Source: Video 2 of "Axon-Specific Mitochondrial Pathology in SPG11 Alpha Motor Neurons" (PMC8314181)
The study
The authors make spinal (alpha) motor neurons from stem cells of patients with SPG11, a hereditary spastic paraplegia caused by loss of the protein spatacsin, and from an SPG11 knockout human embryonic stem cell line, and compare the form, function and transport of their mitochondria with controls.

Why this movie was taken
It is a sample time-lapse of mitochondria in axons. The frame label says SPG11; which patient or knockout line is not stated. Neurons were grown with human astrocytes in a microfluidic chamber whose 450 µm-long microgrooves let axons through; the proximal part of the grooves was filmed. Mitochondria carry MitoDsRed, delivered by lentivirus on the soma side (shown white on black). Single panel, widefield fluorescence, 63x oil objective. One frame is 5 s; the printed counter is the frame number, 0 to 120, so 10 min in all. No scale bar; the paper gives an image width of about 200 µm. Which side faces the somata is not marked.

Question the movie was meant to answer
Do mitochondria in these axons move, how many, in which direction and how fast?

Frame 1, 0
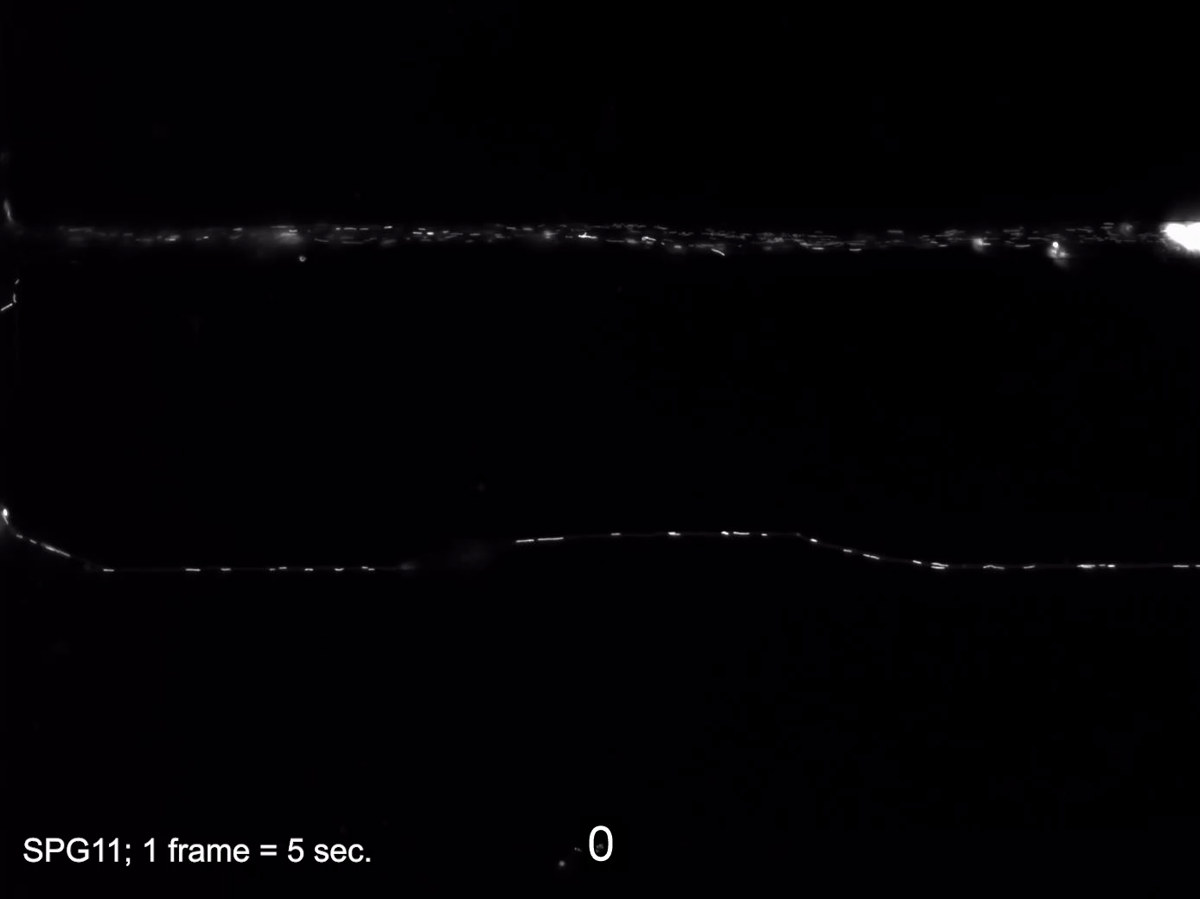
Motor axons from SPG11 neurons thread two microgrooves here, and MitoDsRed in the mitochondrial matrix shows how each axon has spread its mitochondria along its length. An axon needs ATP and calcium buffering far from its soma. From other work, kinesin-1, linked through Miro and TRAK, carries mitochondria outward along microtubules, dynein carries them back, and syntaphilin can anchor them, so at any time many are parked and a minority travel. The time-lapse will test how loss of spatacsin, a protein tied to lysosome recycling, leaves this traffic.

The upper groove holds a bundle of many axons, its mitochondria crowded and overlapping. The lower groove carries one or very few axons, whose separate mitochondria are short rods, roughly 1–5 µm long, lying along the axon with gaps of several micrometres. Two lie side by side near one bend, so a second axon may run there. The large bright mass in the upper groove is probably a cell body or debris. Axons turn at one edge as if entering the grooves, which hints at the soma side but does not prove it, so anterograde and retrograde cannot yet be assigned. A single frame gives distribution and shape, not motility.

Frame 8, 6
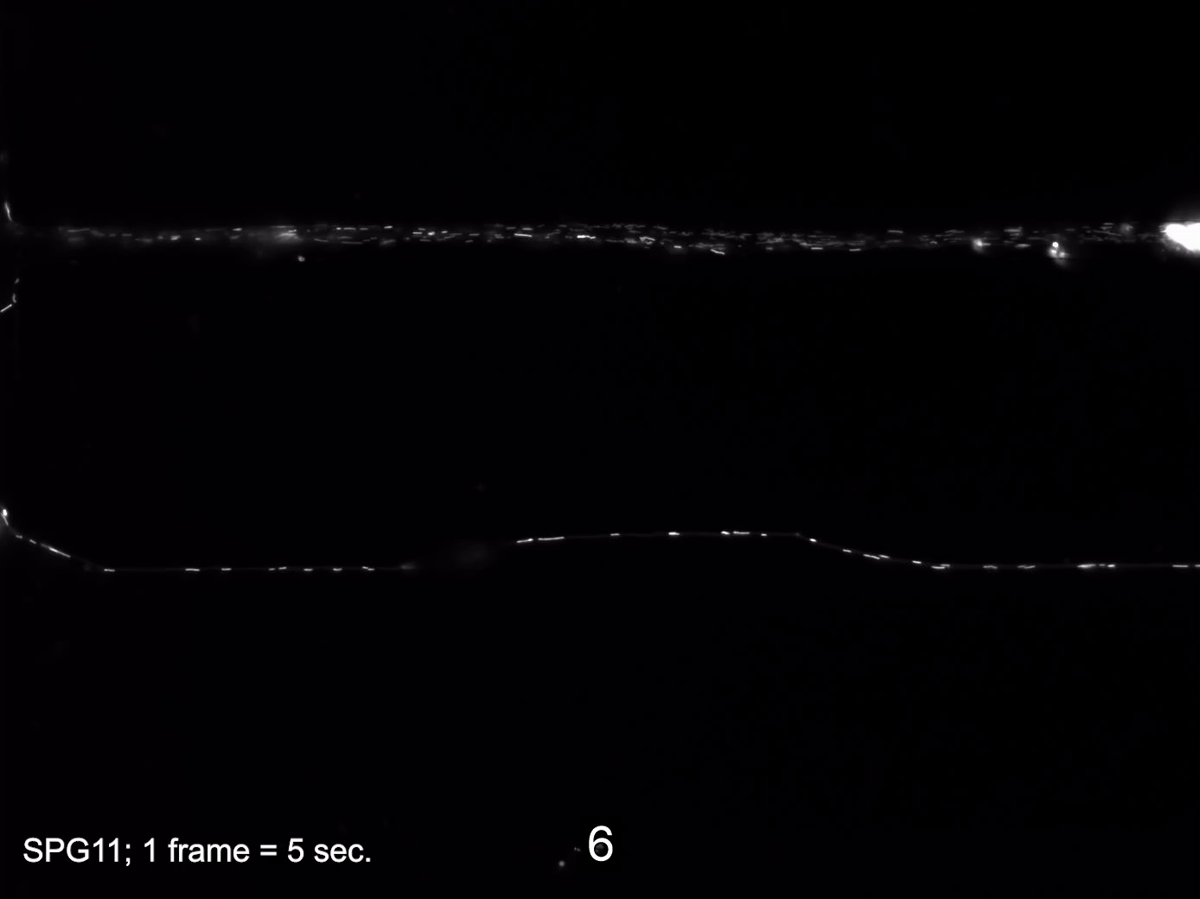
Motor-driven transport is working in this SPG11 axon, and it already runs both ways. One mitochondrion in the lower groove leaves the side-by-side pair at the far bend and heads toward the edge where the axons turn in, covering about 9 µm, with a mean near 0.5 µm/s over the last 15 s. Farther out, beyond the pair, a dimmer mitochondrion separates from a parked one and goes the opposite way, about 4 µm, up to the next parked one. Such directed runs fit microtubule motors, not diffusion. If the turning edge is the soma side, dynein is probably pulling the first and kinesin the second, but this is unproven. Both take their largest step in the same frame, so uneven frame timing may contribute and single-step speeds are unsafe.

On the way the first traveller overlaps a parked mitochondrion, then the two separate and one remains in place; the brief brightening is overlap, with no sign of lasting fusion. Most others hold position, probably anchored or without engaged motors. Since one of the pair was a traveller, their side-by-side position is weaker evidence for a second axon. In the crowded bundle one rod can still be followed, probably about 13 µm away from the turning edge.

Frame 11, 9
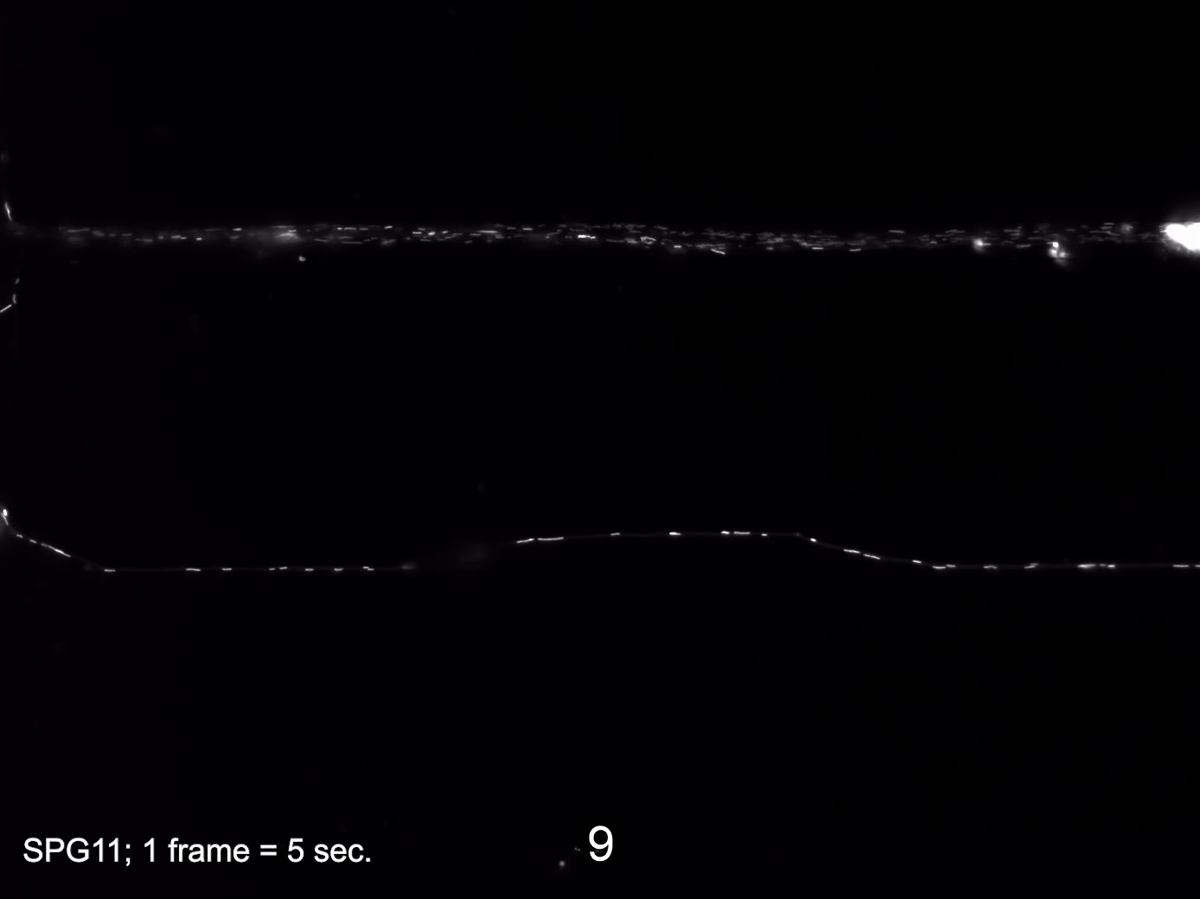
The axon keeps both movers going. The traveller advances about 4 µm in these 15 s (mean 0.3 µm/s) toward the edge where the axons turn in, without reversing. It slides past a second parked mitochondrion and draws up to the next one. The one it passed stays in place with its shape unchanged, so this was again overlap and not fusion, and a parked mitochondrion does not block the track.

Beyond the side-by-side pair, the opposite-direction mover also meets a parked mitochondrion and draws across it, about 2 µm farther from the turning edge. Transport in the two directions therefore uses the same stretch-by-stretch passage past parked organelles. On the sloping entry segment, a brighter spot creeps about 1 µm away from the edge along a long parked mitochondrion, probably another mover lying over it.

In the bundle, a bright rod probably shifts about 6 µm toward the edge over the last 10 s, near 0.6 µm/s, although its neighbours make its identity less certain. Nearly all other lower-groove mitochondria hold position.

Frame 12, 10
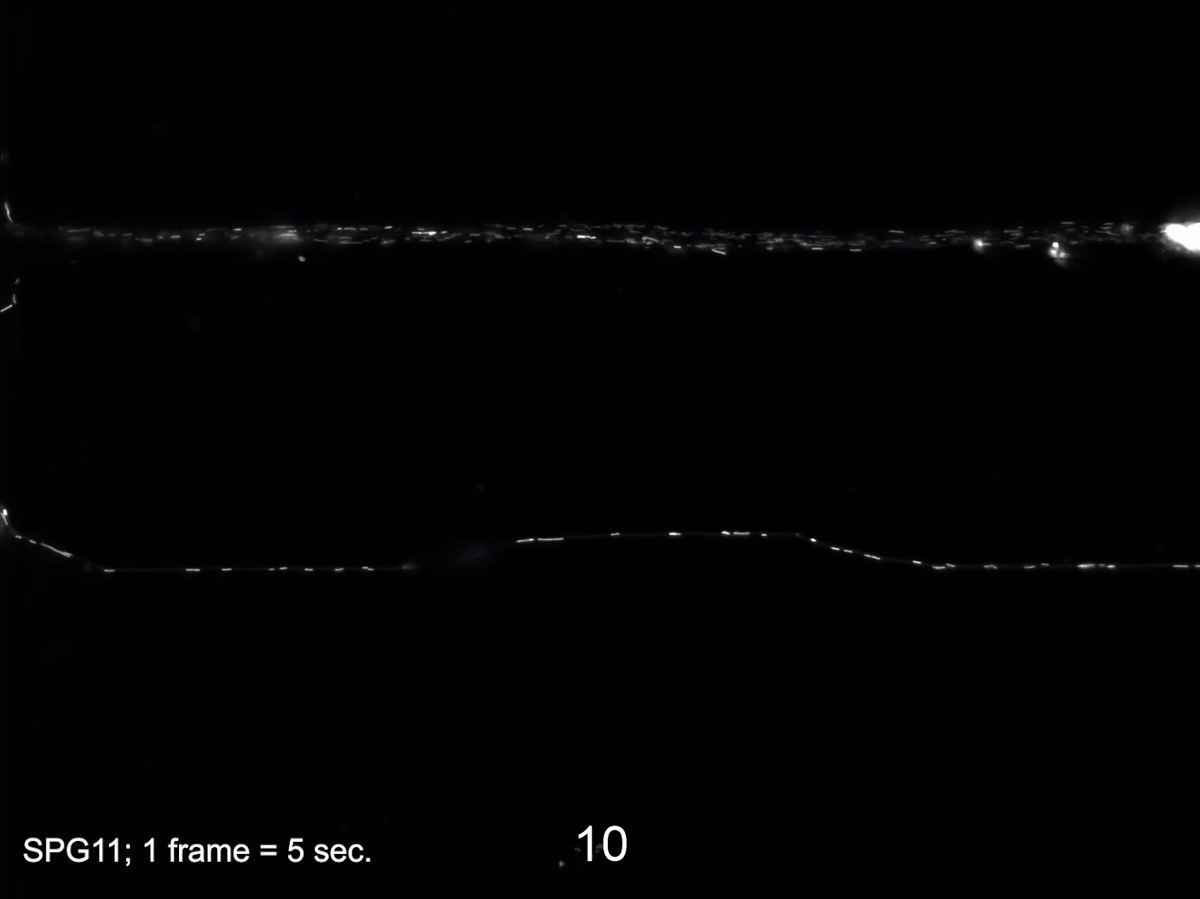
The traveller keeps going. In 5 s it crosses a third parked mitochondrion and comes out just clear of it on its far side, toward the edge where the axons turn in, covering about 3.5–4 µm. The parked one stays put. Since the two arrived separately, passing explains the gap better than fission of one organelle; a swap, in which the parked one leaves and the arrival takes its place, is less likely but not excluded.

Farther from that edge, past the side-by-side pair, the opposite-direction mover now stands clear of the parked mitochondrion it had been crossing, so one overlapped signal becomes two. It too passed rather than fused.

The bright rod in the bundle also makes a large step toward the edge, probably about 11 µm. Because mitochondria in separate axons and in both directions step far in this one frame, the spacing of the frames probably sets part of the apparent burst, and it should not be read as a motor slipping and re-engaging. The other lower-groove mitochondria nearby hold position.

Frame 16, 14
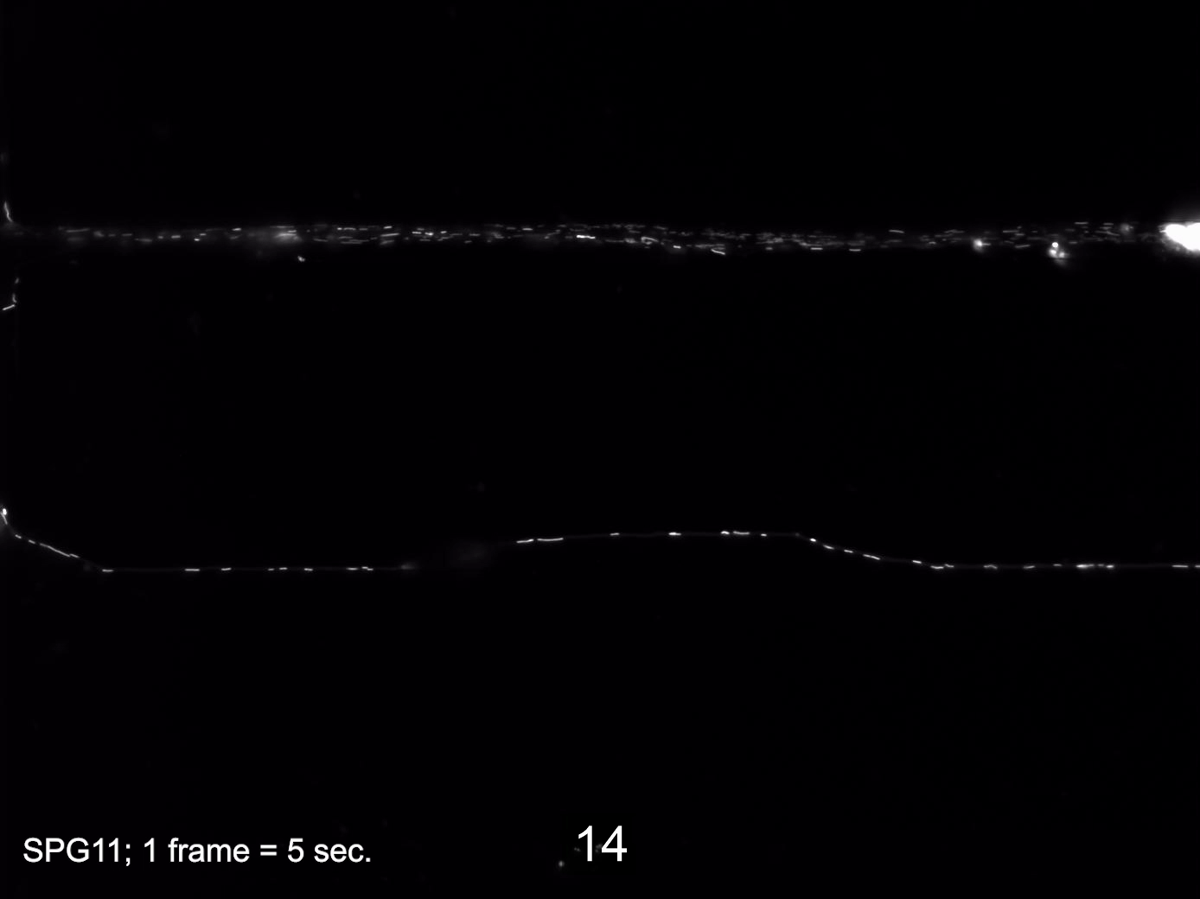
The axon now has two clear movers heading away from the edge where the axons turn in, as well as the traveller heading toward it. In the last 5 s, a mitochondrion in the straight stretch nearer the edge leaves its long-held position and moves about 2 µm away from the edge. Its parked neighbours hold still, so this is motor engagement or release from an anchor, not the axon shifting. If that edge is the soma side, kinesin is probably driving it.

The opposite-direction mover beyond the side-by-side pair gains about 2 µm more over 20 s, opening the gap to the mitochondrion it crossed. On the sloping entry segment, a mitochondrion now protrudes from the far end of a long parked one, also away from the edge.

The earlier traveller advances only about 1 µm. The far mover and the bundle's bright rod slow over the same frames, so part of this apparent pause is probably frame timing and not each organelle's own stop. In the bundle, the rod then continues about 4 µm toward the edge, clear enough to follow but still among neighbours.

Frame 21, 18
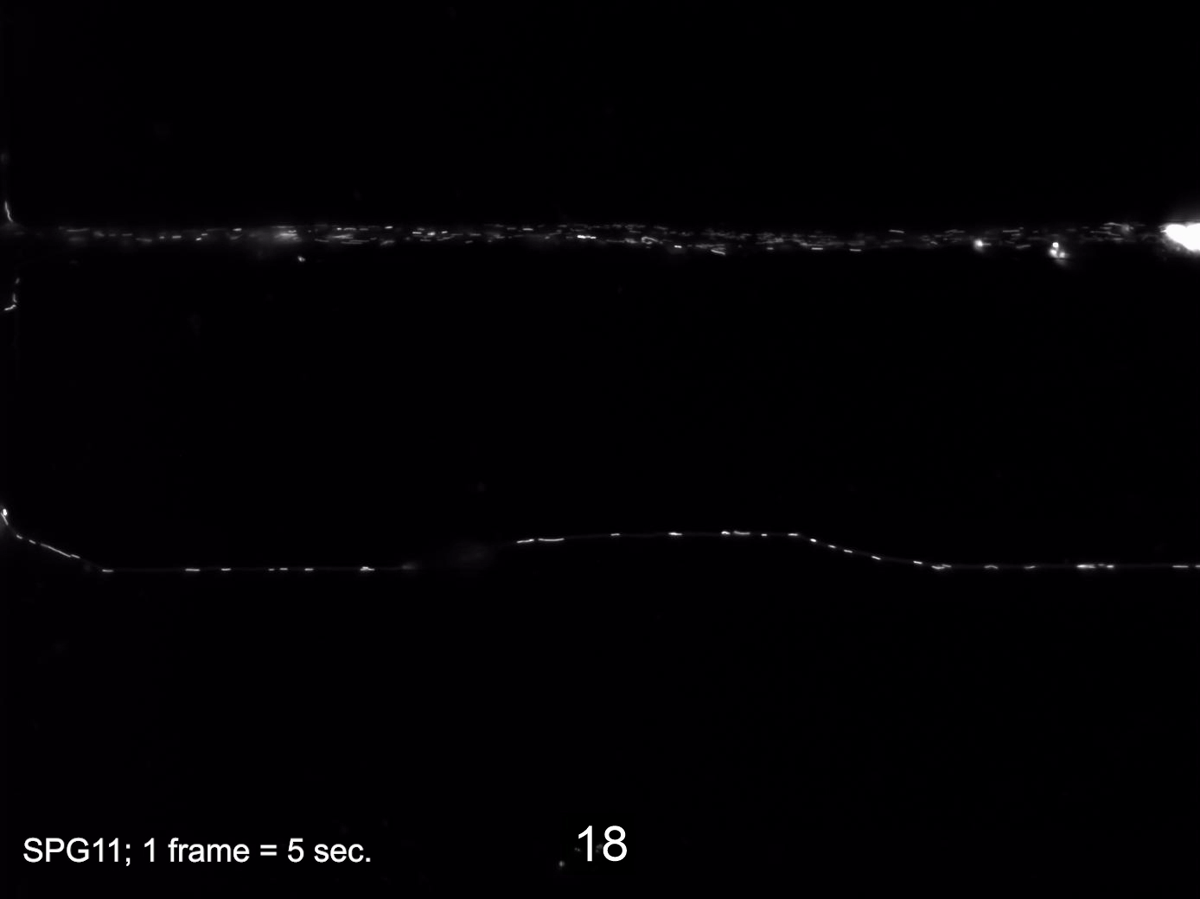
The axon now runs several mitochondria at once, in both directions. The first traveller advances about 4 µm past a fourth parked mitochondrion, then 2 µm more, averaging near 0.3 µm/s over these 20 s.

A second, smaller traveller follows it toward the edge where the axons turn in; its MitoDsRed signal is about three-quarters of the first one's, which helps tell them apart. It emerges from an elongated signal on the descending stretch, crosses the next parked mitochondrion and clears it by the end, covering about 6 µm at 0.3 µm/s. The parked ones stay, so passing again fits better than lasting fusion; whether it first separated from an overlap or by fission is unclear.

Two opposite-direction movers have reached neighbours. The one in the near straight stretch moves about 2 µm in the first step, then stays merged with the next mitochondrion for 15 s. The far one advances about 5 µm and enters a bright cluster, where it overlaps the mitochondria already there. Overlap, docking or fusion remain possible. Most other mitochondria stay parked.

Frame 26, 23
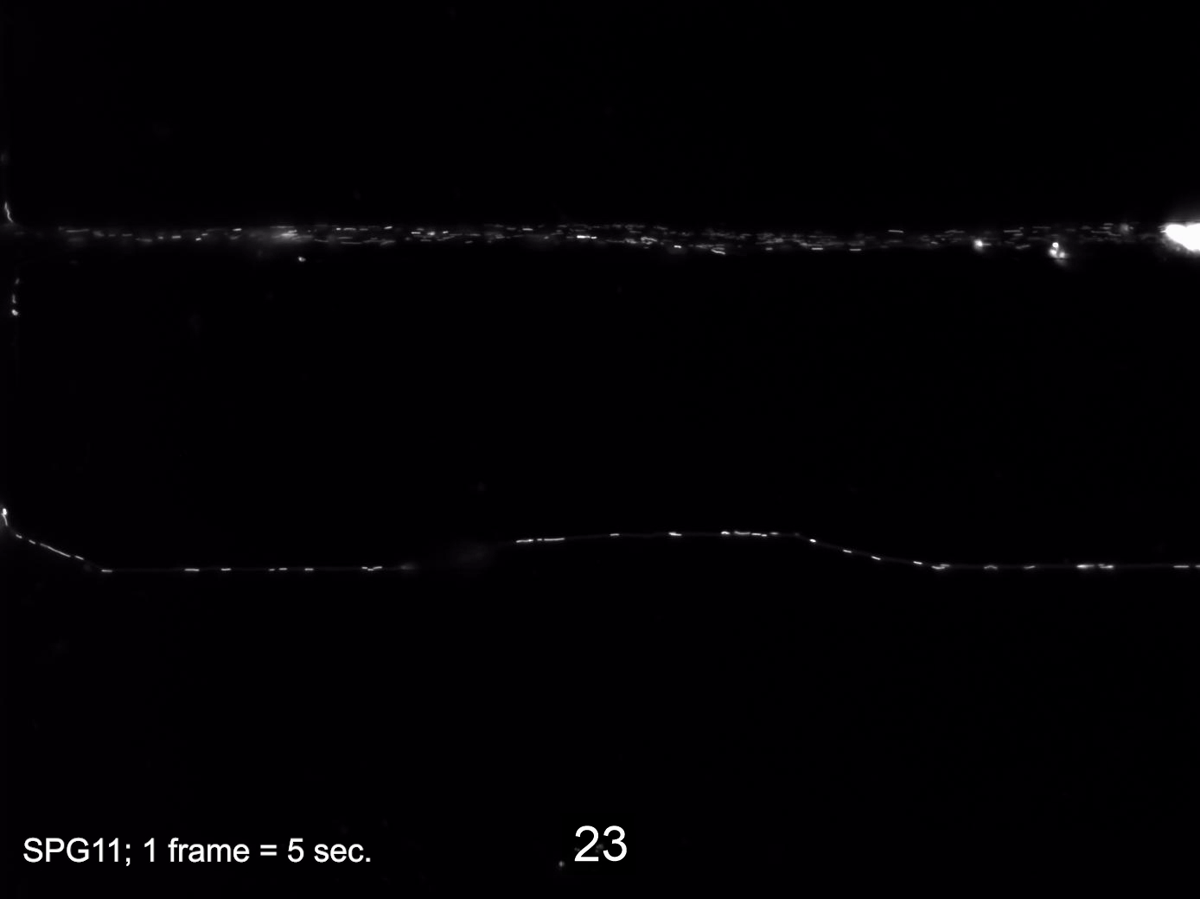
This SPG11 axon is sending two mitochondria along the same stretch toward the edge where the axons turn in. The second traveller crosses the parked mitochondrion at the bend and slips out on its far side, totalling about 9–10 µm in 25 s (near 0.4 µm/s), while the one it crossed keeps its place.

The first traveller covers about 6 µm. It runs up to the next parked mitochondrion, merges with it for over 10 s, and at the end that signal stretches toward the edge, so it is probably emerging, though brief fusion is not excluded. One advances while the other waits, which suggests control by each organelle's own motors and local contacts and not an axon-wide signal.

The far opposite-direction mover threads the bright cluster. It lies beside a small parked mitochondrion there for a while, appearing as a doubled signal, then reaches the next one about 3 µm farther on. The near one begins to clear its neighbour, as their merged signal lengthens away from the edge. Most others stay parked.

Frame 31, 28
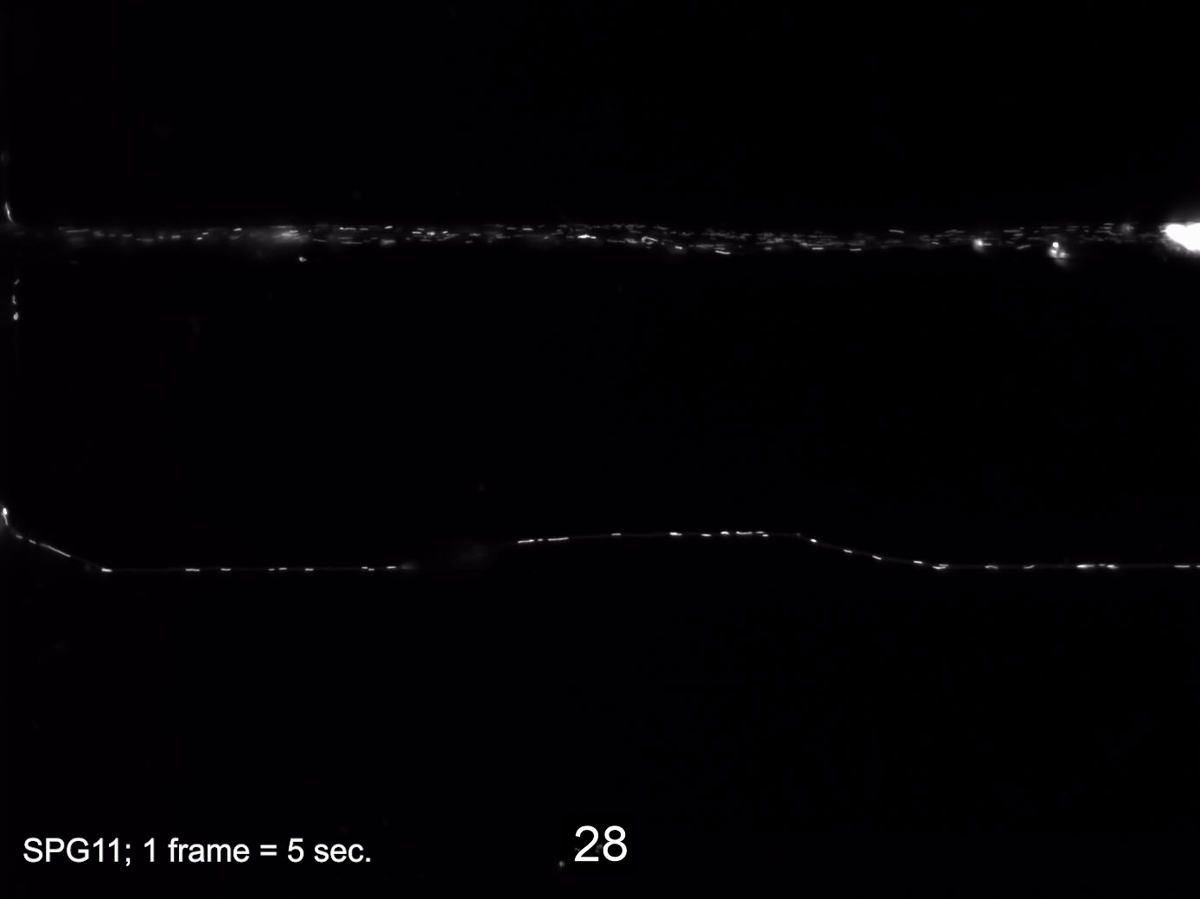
The first traveller was overlapping its parked neighbour, not lastingly fused with it. It goes on toward the edge where the axons turn in, crosses two more parked mitochondria, one of them long, and by the end stands about 3 µm clear of the second. It covers about 8 µm in 25 s (0.3 µm/s), and those it crossed stay behind. The second traveller meanwhile holds near a parked mitochondrion and overlaps it, and only begins to emerge on the far side at the end, after about 2 µm. The two still behave differently on one axon, which again points to control at each organelle.

The near opposite-direction mover clears its neighbour, opening a gap and gaining about 3 µm. The mitochondrion from the sloping entry segment runs about 4 µm the same way onto the parked one at the bend. The far opposite-direction mover just shows beyond the last mitochondrion of the cluster. Both directions therefore remain active. Elsewhere in the lower groove, most mitochondria stay put.

